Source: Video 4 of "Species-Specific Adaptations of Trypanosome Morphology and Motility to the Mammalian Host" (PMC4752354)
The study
The authors film living trypanosomes of several livestock-infecting species by high-speed microscopy in blood, in media of different viscosity and among micropillars, and compare their swimming and cell shape.

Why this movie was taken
It is one of a set of example movies (S1–S5) behind the scoring of single-cell trajectories into motility types. It shows bloodstream-form T. brucei (strain not given for this movie; probably ILTat 1.4) in a fresh, undiluted wet film of mouse blood, so blood cells surround the parasite. It is a single panel of unlabelled transmitted-light imaging in grey, with no fluorescent marker. The numbered white line is the authors' tracking overlay (in the companion S1 Video it follows the posterior tip; presumably the same here). The black circle is also an added overlay; in this study such circles are 25 µm across. Recording was at 500 frames per second, in runs of up to about 16 s; the playback rate and exact duration of this file are not stated, and no clock or scale bar is visible in the frames supplied.

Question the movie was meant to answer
How does a single T. brucei cell move through mouse blood over several seconds, and what path does it take?

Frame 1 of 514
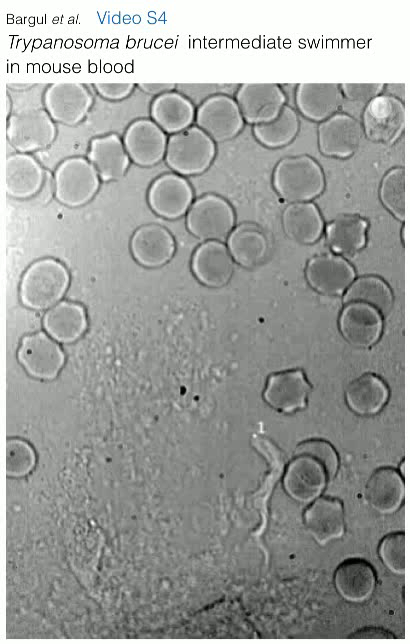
The system is a single bloodstream-form *T. brucei* in mouse blood, a flagellate that lives outside host cells and must swim through crowded plasma. Its flagellum emerges near the posterior end and runs attached along the body, extending beyond it as a free anterior tip. From other work, waves travelling from the flagellar tip toward the base pull the cell forward, anterior first, and bend and rotate the microtubule-supported body. Reversed, base-to-tip waves cause backward movement or reorientation. Swimming also helps clear bound antibody by sweeping surface coat proteins rearward for endocytosis. The movie tests how these beats add up to a path among erythrocytes, which can be both obstacles and surfaces to push against; the authors class this cell as an intermediate swimmer.

Here the parasite lies extended beside a pair of overlapping erythrocytes, its blunter posterior at the tracking label and its body tapering through several bends to a thin anterior end. These bends suggest an active flagellar wave, but one frame cannot give its direction, and no track has been drawn yet. The cell spans roughly three erythrocyte diameters, about 20 µm. Many erythrocytes are round, while a few are crenated, probably from the wet film. The cells are loosely spaced, leaving the parasite open plasma on one side.

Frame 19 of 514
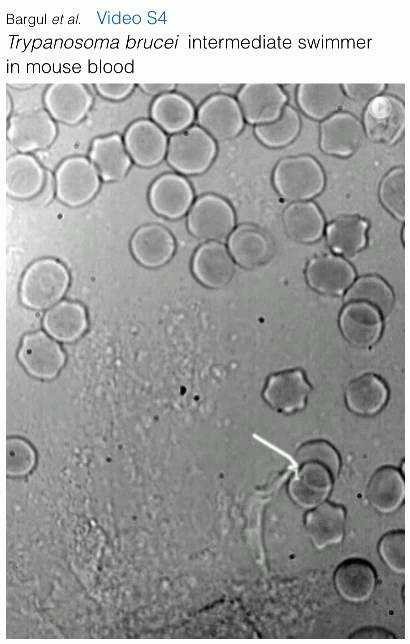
The parasite is reshaping and swinging its body more than travelling. The posterior tip sweeps about one erythrocyte diameter (roughly 7 µm) sideways onto the neighbouring red-cell pair, then slows sharply there. The anterior end shifts only slightly, so the first long stroke of the track is mostly a swing of the rear, not net swimming by the whole cell.

The posterior elbow that bulged toward the red cells gives way to a broad arc bowed away from them. Flagellar bending passed to the body through its attachment, probably with some rotation about the long axis, would do this because the microtubule cortex bends along with the flagellum. The wave direction is still unresolved, and the doubled mid-body outline may be motion blur or frame blending.

The lower erythrocyte and its crenated neighbour are nudged slightly away, while more distant cells stay put. This suggests that the parasite pushes them directly or through the plasma, and that they may in turn check its swing.

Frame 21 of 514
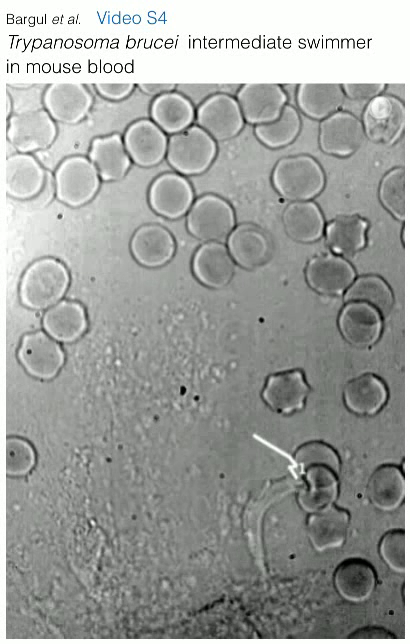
The parasite's posterior end is now pushing into the lower erythrocyte of the pair, turning part of the beat's force into deformation of that cell. The erythrocyte gains a dark notch where the tip meets it, narrows, and shifts less than 1 µm away along with its crenated neighbour, while the overlapping upper cell barely moves. This strengthens the case for direct pushing. Such denting is expected of a soft membrane on an elastic spectrin skeleton, although some overlap in depth could exaggerate the notch; earlier work reported that trypanosomes displace erythrocytes but cannot deform them (PMC3499580), so the dent is noteworthy.

The trypanosome's body rounds its remaining angle into a smoother, deeper arc while its anterior end stays nearly fixed. The posterior tip makes only short zigzags, so there is still almost no net travel. A short dark edge on the outer bend, possibly the flagellum, shifts toward the posterior, but so few successive shapes cannot separate a travelling wave from rotation of the twisted body, so the wave direction stays open.

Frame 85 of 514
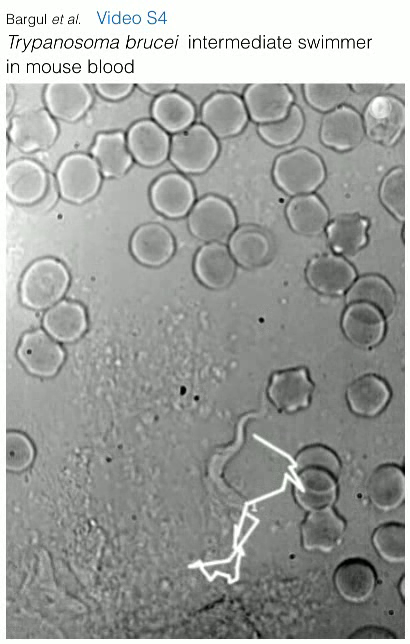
The parasite turns itself around and then swims off, linking a tumble to a short forward run. The posterior tip leaves the red-cell pair and works some 19 µm away from it, while the anterior end swings the opposite way. For about a third of the interval the cell lies crosswise with its anterior near the lower crenated cell; it then coils compactly and blurs, probably tilting partly out of focus. In all, its anterior turns through roughly half a circle.

The run comes late and fast. The posterior tip moves about 11 µm back beside its earlier path, while the body stretches ahead with its thin anterior end reaching the upper crenated cell. Anterior-first travel fits tip-to-base waves; the preceding turn may involve a wave reversal or asymmetric beating, but neither wave is resolved here.

The dented erythrocyte is round again almost at once, while the tip still lies over its margin. That fits elastic recoil as the tip slides over or under the cell, rather than overlap in depth alone.

At least one other trypanosome enters at the field edge, about 20 µm or more away, and bends there without approaching the tracked cell, so the two are unlikely to push on each other.

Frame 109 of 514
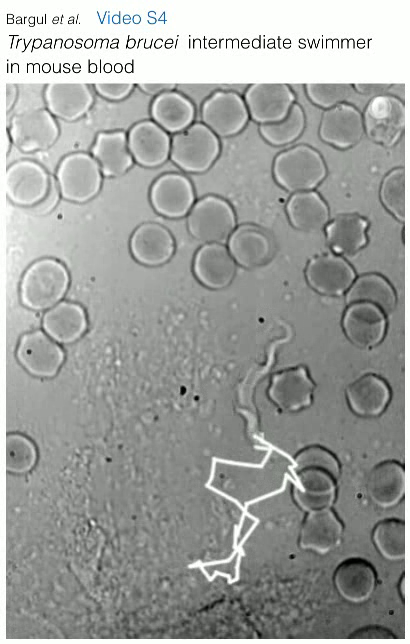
The parasite keeps running forward, anterior first, and slips past the upper crenated erythrocyte. Both ends advance by about one and a half erythrocyte diameters (roughly 10 µm, half a cell length), so this is real travel rather than a swing of the rear. The posterior tip takes more than twice that distance, swerving first away from the red-cell pair, then quickly back toward it, as expected when each bend throws the trailing end sideways.

A bend bulging toward the red cells stays almost fixed relative to them while the parasite threads through it, passing from mid-body to the posterior as an opposite bend forms ahead. Flagellar beats last only about 55 ms in other work (PMC3499580) and are probably missed between these images, so this slow bend may reflect the twisted, rotating body rather than one wave. Tip-to-base beating is inferred mainly from anterior-first travel.

The crenated cell neither shifts nor dents visibly, so the parasite probably slides by with little force. Its posterior tip is now back near the track's start, with its anterior pointing roughly the opposite way: reorientation with almost no net displacement so far. The other trypanosome leaves at the field edge.

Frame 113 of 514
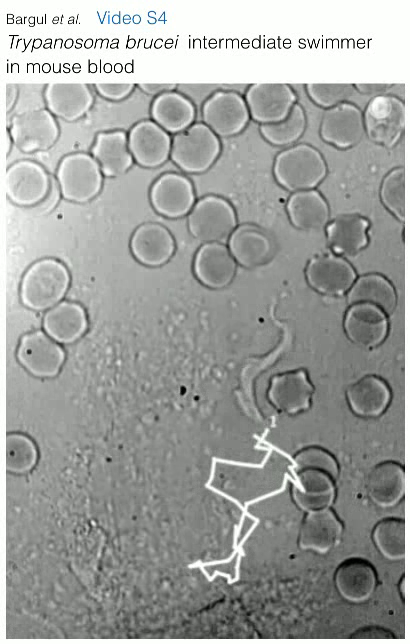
The parasite carries its forward run on by a small step, roughly 2–3 µm at both ends, so the whole cell moves rather than just its rear. The curled anterior end unrolls and reaches forward into open plasma, mostly within the first couple of frames. The posterior loses its kink and is drawn inward below the crenated erythrocyte.

The bend next to the anterior end stays nearly fixed relative to the erythrocytes as the cell advances through it, and a small opposite bend appears at the thin tip. That is compatible with waves starting at the tip and passing rearward, but the images are too far apart in the beat cycle to follow one wave, and rotation of the twisted body could look the same. The wave direction is therefore inferred from the anterior-first travel.

The mid-body arcs around the crenated cell, which neither dents nor clearly moves. The arc may be just one phase of the wave that happens to fit around it, so these frames do not show the parasite pushing off it. The other erythrocytes also stay put, so bulk flow is not carrying the parasite.

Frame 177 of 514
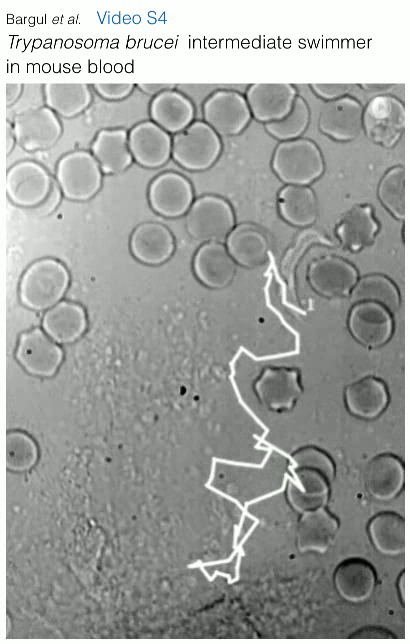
The parasite turns its forward run into real displacement, then stalls where erythrocytes close in. It clears the crenated cell anterior first and reaches a gap between one cell of a touching pair, a second crenated cell and an oval one. While the anterior stops advancing there, the posterior keeps coming, ending nearly four erythrocyte diameters (about 25 µm) ahead.

In the gap, the parasite pushes its neighbours apart: the nearer cell of the touching pair dents and narrows where the anterior meets it, while the second crenated cell shifts the other way. The posterior then swings back about 10 µm and the anterior retreats slightly toward that crenated cell, leaving the body arched around the oval cell. An obstructed anterior probably prompted this pivot, but a brief base-to-tip reversal is also possible; neither wave is resolved here.

The crenated cell passed earlier shifts about 2 µm toward the vacated path as the posterior leaves, so it was not wholly undisturbed; contact or flow in the parasite's wake could explain this.

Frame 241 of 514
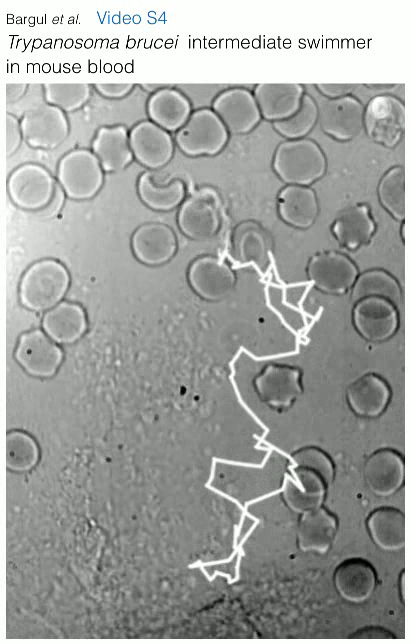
The parasite gets out of its stall by backing up, turning its front and forcing a new route through a different erythrocyte cluster. First its posterior retreats about another 5 µm while the anterior leaves the second crenated cell, brushes past the touching pair and coils toward the overlapping, or paired, erythrocyte at the near end of a chain. Both ends withdrawing makes a brief base-to-tip reversal more plausible, though folding of the body could also contribute.

The anterior then drives into and across this paired erythrocyte and its chain neighbour, whose surfaces crease along its path; it probably squeezes over or under them. The trailing posterior first swings against the oval cell, flattening its near edge. Anterior-first travel then brings the posterior about 17 µm from its farthest retreat, consistent with tip-to-base waves, but individual waves are not resolved.

Erythrocytes here yield rather than block. The chain opens, the lower cell moves about 2 µm aside, and the anterior notches an upper cell before bending a round one into a crescent. The creases fade as the body passes, though the paired cell stays narrowed, so its recovery is incomplete so far.

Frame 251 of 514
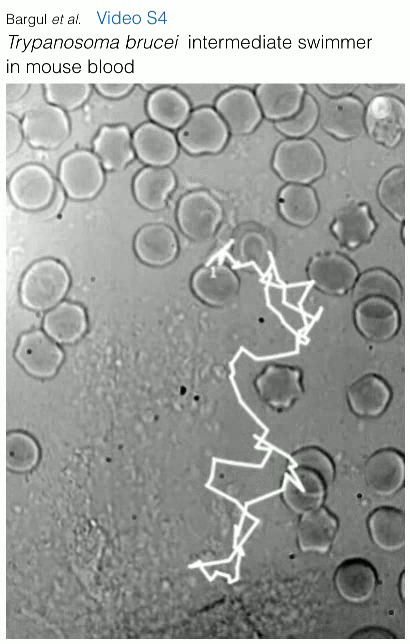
The parasite's forward push fails here. Its anterior lets go of the erythrocyte it had bent into a crescent, sweeps around to the side facing the parasite and indents that side instead. Its posterior first advances slightly, then swings back about 5 µm toward the lower erythrocyte. Both ends thus finish a little farther back, with the body bowed around the cell it had been crossing. This could be a brief base-to-tip reversal or simply recoil of a bent body whose tip has lost its hold; no wave can be followed here.

The crescent-shaped erythrocyte is nearly round again as soon as the tip leaves, as expected of elastic membrane recoil, before a smaller notch forms on its near side. It ends touching the chain, where the neighbouring cell becomes broader and less upright, so the push probably passes from cell to cell. The creased cell smooths out as the body moves to its margin, and the lower cell shifts about 1 µm as the posterior swings against it.

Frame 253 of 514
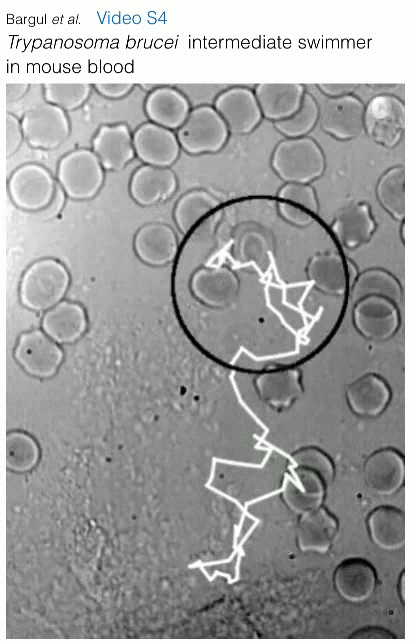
The parasite remains held up among the erythrocytes, still beating but making no clear headway. Its anterior tip appears to slip around the erythrocyte it was indenting: the notch on the near side opens out, and a smaller one forms on the underside. That again fits elastic recoil of the membrane as the load moves. The posterior shifts only about 2 µm beside the lower cell, so this looks like probing or bending in place, though no wave direction can be read.

The authors now draw their 25 µm circle around the stall, reversals and turns of the later path, while the straighter stretch enters from outside it. In this study such a circle marks tumbling, meaning more than two seconds without moving farther than about one body length. A directed run followed by such a phase is what defines an intermediate swimmer. Here the slow phases coincide with crowding, which probably contributes, but spontaneous changes in beating could also cause them.

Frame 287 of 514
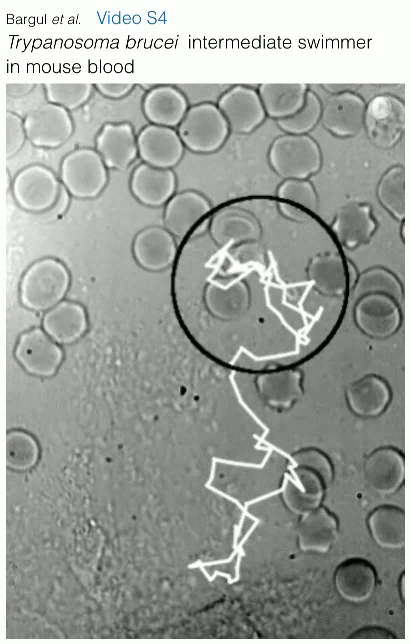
The parasite gives up its blocked route and backs out of it, posterior first, though it is still among the erythrocytes. Its anterior briefly slides past the erythrocyte it was indenting and reaches plasma beyond, while its posterior digs a notch into the lower erythrocyte. The front then withdraws as the posterior swings away and travels back beneath the paired erythrocyte, ending about 12 µm from where it began. The body follows around the paired cell, with its anterior now hard to separate from that cell.

Retreat of the whole cell, lasting longer than the earlier recoils, makes base-to-tip waves more likely, though individual waves remain unresolved. In other work, *T. brucei* among dense obstacles also reverses its beat and swims backward, which avoids trapping (PMC3499580).

The erythrocytes close the opened path. The notched cells round up, and the chain draws together. The paired cell broadens and shifts about 3 µm, showing that its earlier narrowing was largely reversible, although a change in tilt could contribute. The lower cell stays displaced by about 2 µm.

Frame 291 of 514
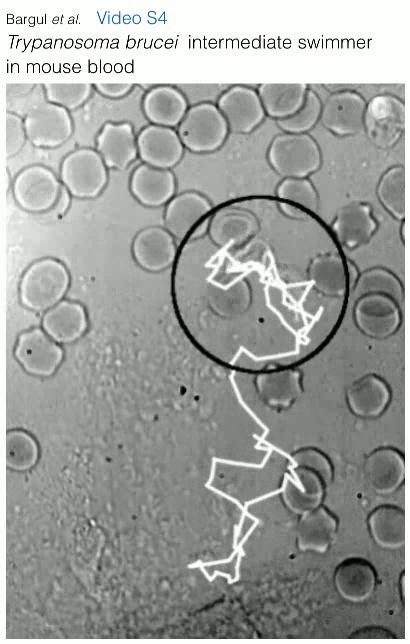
The parasite is still in contact with the erythrocyte chain as it backs out, and it keeps reshaping one cell without a clear new run. Its body, bent into an arch between the paired and lower erythrocytes, rises against the paired cell, whose facing side loses its rounded outline and becomes obliquely creased. The rest of the chain shows no clear change in shape or position.

The load is thus local, and the arched body rather than the anterior tip lies against the crease, pressing on the cell directly or through the thin layer of plasma. The recovery seen earlier was therefore temporary: this soft cell deforms again under renewed load. The lower erythrocyte stays in place; the apparent fading of its edge is probably an image artefact. The posterior retreats only about 2 µm farther, alongside the oval erythrocyte, so these frames neither strengthen nor weaken the case for base-to-tip waves.

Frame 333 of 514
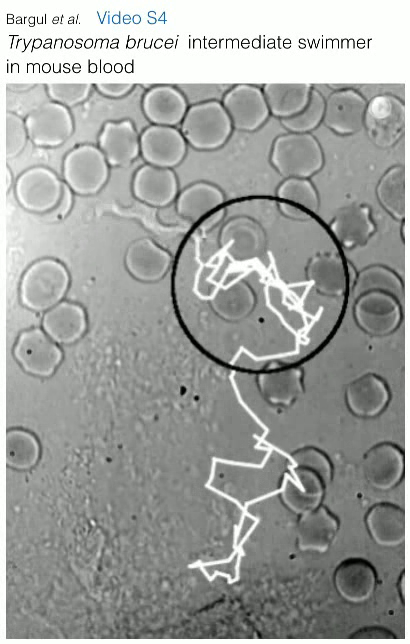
The parasite turns its retreat into an escape, swimming forward through a different gap. Its thin anterior emerges beside the paired erythrocyte, pointing away from the crowd it had entered, curls around the isolated round erythrocyte, and then threads between that cell and the chain. The tip advances roughly 14 µm, fastest early on. The posterior reverses course: it runs back between the paired and lower erythrocytes, swings around the lower one and follows into the gap, about 18 µm in all. The whole cell therefore travels anterior first. Backing up probably freed and reoriented it, but forward swimming carries it out. Tip-to-base waves would explain this run, although the several bends now visible cannot be followed individually.

The gap widens as the parasite passes. The isolated erythrocyte is indented, briefly bent into a crescent, then left flattened on the facing side and pushed about 2 µm away, while the nearest chain cell shifts a similar distance the other way. The paired cell rounds up once the load leaves, again consistent with elastic recoil.

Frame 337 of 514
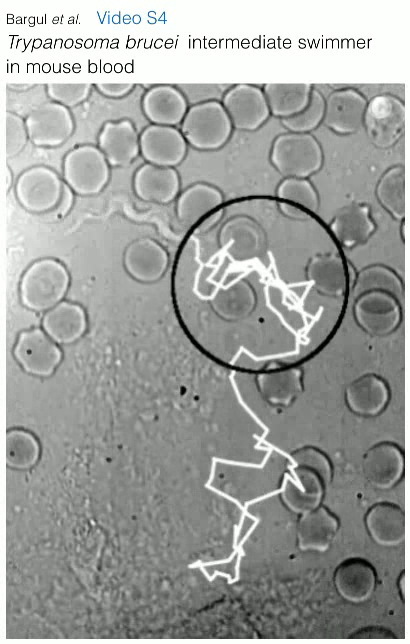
The parasite keeps swimming forward out of the gap, and its thin anterior, probably mostly free flagellum, now reaches into the plasma beyond the chain. The tip unrolls forward by roughly 5 µm. The posterior follows by only about 2 µm, mostly late in the interval, so part of the tip's gain is straightening of the front.

A shallow bend forms ahead of the sharp one under the chain erythrocyte. The sharp bend stays nearly in place, or slips slightly toward the posterior, while the tip advances. As in the earlier run, this is compatible with waves passing from tip to base, but beats are probably missed between images and rotation of the twisted body could contribute, so the bends alone do not settle it.

The load on the neighbouring cells switches sides. The isolated erythrocyte, flattened as the body squeezed past, rounds up within a few frames, while the chain erythrocyte opposite becomes notched where the sharp bend lies against it. The parasite probably pushes against this soft cell, but whether that contact aids propulsion is not shown.

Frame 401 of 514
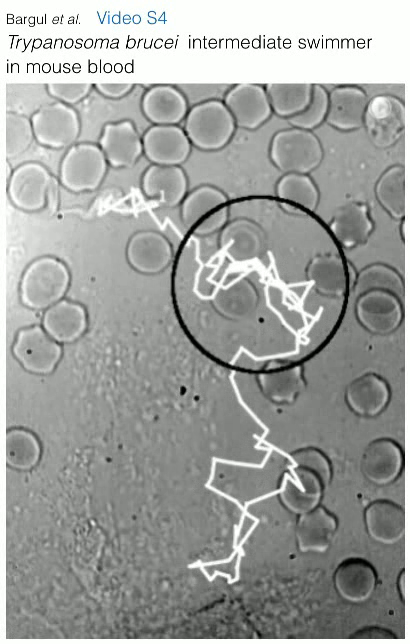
The parasite finishes its forward run and then backs up along almost the same path, folding its front as it goes. Its anterior slides beneath the overlapping erythrocyte pair, distorting its margin, and unrolls to the field edge while its posterior follows by about 14 µm, mostly early in the interval. The posterior then zigzags and returns about 9 µm, as the anterior curls into a hook, withdraws and folds up against the same pair, whose margin creases again.

Sustained retreat of the posterior together with the front favours base-to-tip waves over simple recoil. Folding could add to the anterior's withdrawal, and the waves themselves are not resolved. Just before the cell turns back, its thin tip curls along the flank of an erythrocyte at the field edge, touching or nearly touching it without denting it. Contact could therefore have triggered this reversal, or it may be spontaneous; the movie does not decide between them, though nothing here confines the cell as tightly as the cluster did.

The chain erythrocyte notched earlier tapers toward the passing posterior, then rounds up once it has moved on, again fitting elastic recoil.

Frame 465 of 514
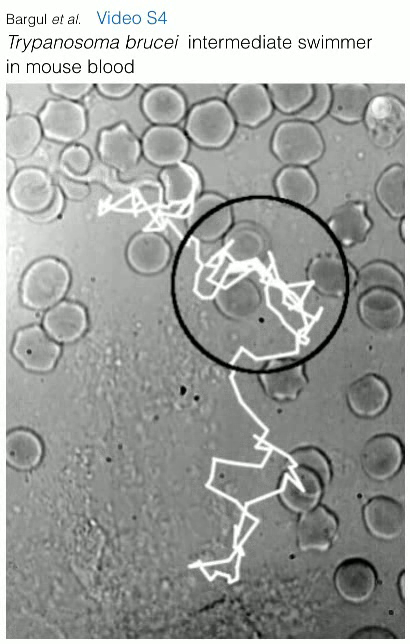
The parasite completes its reversal posterior first, then swims forward again along a new route. Its posterior leads for about 10 µm into the gap between the last chain erythrocyte and its neighbour, curving around the chain cell and narrowing it, while the anterior withdraws from the overlapping pair. Travel this long into a new gap strengthens the case for base-to-tip waves over recoil, though no wave is resolved.

The anterior then turns beneath the crenated erythrocyte and drives into the oval one, consistent with a return to tip-to-base beating. The oval cell folds into a C, then two lobes, as the front reaches the overlapping pair and creases it again. The parasite probably pushes in or slides over the cell; nothing shows it piercing the membrane. Meanwhile the posterior swings below the chain cell, then back up to dent its other side, ending near its starting point. The reversal thus redirects the front with little net displacement, as expected of an intermediate swimmer.

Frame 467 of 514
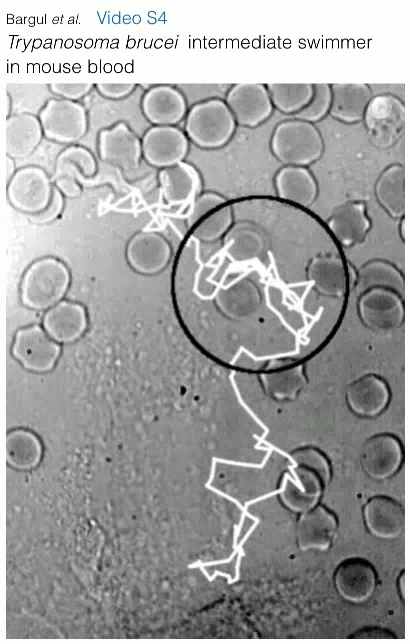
The parasite stays wedged in the oval erythrocyte and keeps beating there, reshaping that cell more than advancing. The cell's upper lobe opens from a nearly closed ring into a broader hook, mostly in the first step, while its lower lobe shrinks. The thin anterior still crosses the narrow waist between them. One flexible cell folded over a moving flagellum would do this, probably with the lobes partly tilted in depth, and nothing shows the membrane torn.

Behind it, the body kinks more sharply beneath the crenated erythrocyte, and the posterior blurs as it loses its clear edge against the chain cell, whose facing side looks more rounded. That suggests the rear is swinging or rotating away and easing its dent, but its tip is hard to place beside the track. Wave direction cannot be read here, and there is no clear net travel. The overlapping pair appears less creased, again fitting elastic recoil.

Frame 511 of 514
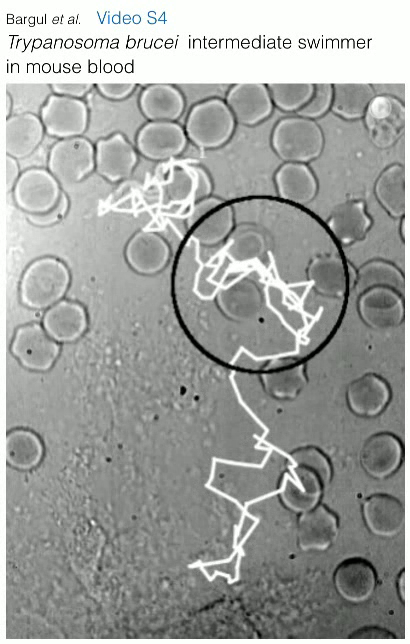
The parasite backs out of the oval erythrocyte and retreats posterior first into a new gap. Its anterior withdraws by roughly 10 µm and the body gathers beneath the crenated cell. Meanwhile the posterior wedges between the end chain cell and the erythrocyte above, ending about 5 µm farther on, beyond the chain cell. Retreat of both ends again favours base-to-tip waves, although folding contributes and no wave can be followed.

The oval erythrocyte stays bent around the beating anterior for about the first third of the retreat, changing between lobed and hooked shapes. It opens into one broad cell only as the front pulls free, confirming that its two lobes were a single folded cell. It keeps a small irregularity on the vacated side but shows no sign of lysis, so elastic deformation remains the best reading. The erythrocyte above the posterior becomes bean-shaped, then flattened.

The final images are virtually identical, probably a held frame rather than a stopped flagellum. The complete track spans about 60 µm, joining directed runs with tangled local reversals, as expected of an intermediate swimmer.

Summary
*T. brucei* swims by flagellar waves that bend its attached, microtubule-supported body. In other work, tip-to-base waves at about 18 per second drive it forward and base-to-tip waves drive it backward (PMC3499580). No clock is shown, so times are frame numbers.

The parasite first swung its rear into an erythrocyte (1–21), tumbled, and returned near its start pointing the opposite way (21–109); meanwhile at least one other trypanosome crossed the field edge without approaching it. It then ran forward past a crenated cell (109–177) and stalled in an erythrocyte cluster, pushing, recoiling and turning (177–253). It backed up (by 287), then swam forward through another gap (by 337). It reversed again (by 401), continued posterior first, then drove forward into an oval erythrocyte (by 465), and finally backed out (by 511).

The posterior ended roughly 40 µm from its start, on a track spanning about 60 µm. Erythrocytes dented, folded or shifted under contact, and most recovered at least partly. Wave direction was inferred from cell travel.

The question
The movie answers this partly. The path is clear: forward runs alternate with tumbling, stalls and backing up, so a long, tangled track yields modest net displacement. Frame 109 shows reorientation near the start; 253 shows a directed run leading into the phase the authors circle as tumbling, over two seconds within about a body length; 337 shows forward escape; 511 shows a second tangle. This fits the authors' intermediate class.

How the cell moves is less certain. The longest run, about 25 µm in some 50 frames, would be impossibly fast if every 500-per-second frame were shown, so the file probably plays near real time with only one or two images per beat. Neither wave direction can then be read from the bends. At an assumed 30 frames per second, the roughly 490 moving frames would span about 16 s and that run would average about 15 µm/s. Posterior swings lengthen the track beyond whole-cell travel.

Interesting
1. The parasite folded an erythrocyte into two lobes, and it reopened as the front withdrew (441–490). Earlier work reported that trypanosomes displace erythrocytes but cannot deform them (PMC3499580), so this is unexpected. Reversible deformation is fairly certain; any benefit is a guess. Comparing passage among normal and chemically stiffened erythrocytes, with membrane dye and three-dimensional imaging, would test it.

2. The parasite reversed after leaving the cluster (about 370–401), when only its thin tip lay along an erythrocyte at the field edge. Light contact or an intrinsic change in beating could be the cause; in other work reversals occur randomly without obstacles (PMC3499580). Confidence is low to moderate. Reversal rates could be compared in cell-free medium of matched viscosity and at varied erythrocyte densities.

3. Some bends stayed nearly fixed relative to erythrocytes as the parasite threaded through them (85–113, 333–337). This could mean little slip, but the sampling makes it more likely to be the slower twist of the rotating body, which turns about three times a second in other work (PMC3499580). Confidence is low. Tracing the flagellum in the original 500 frames-per-second recording and comparing wave speed with swimming speed would test this.

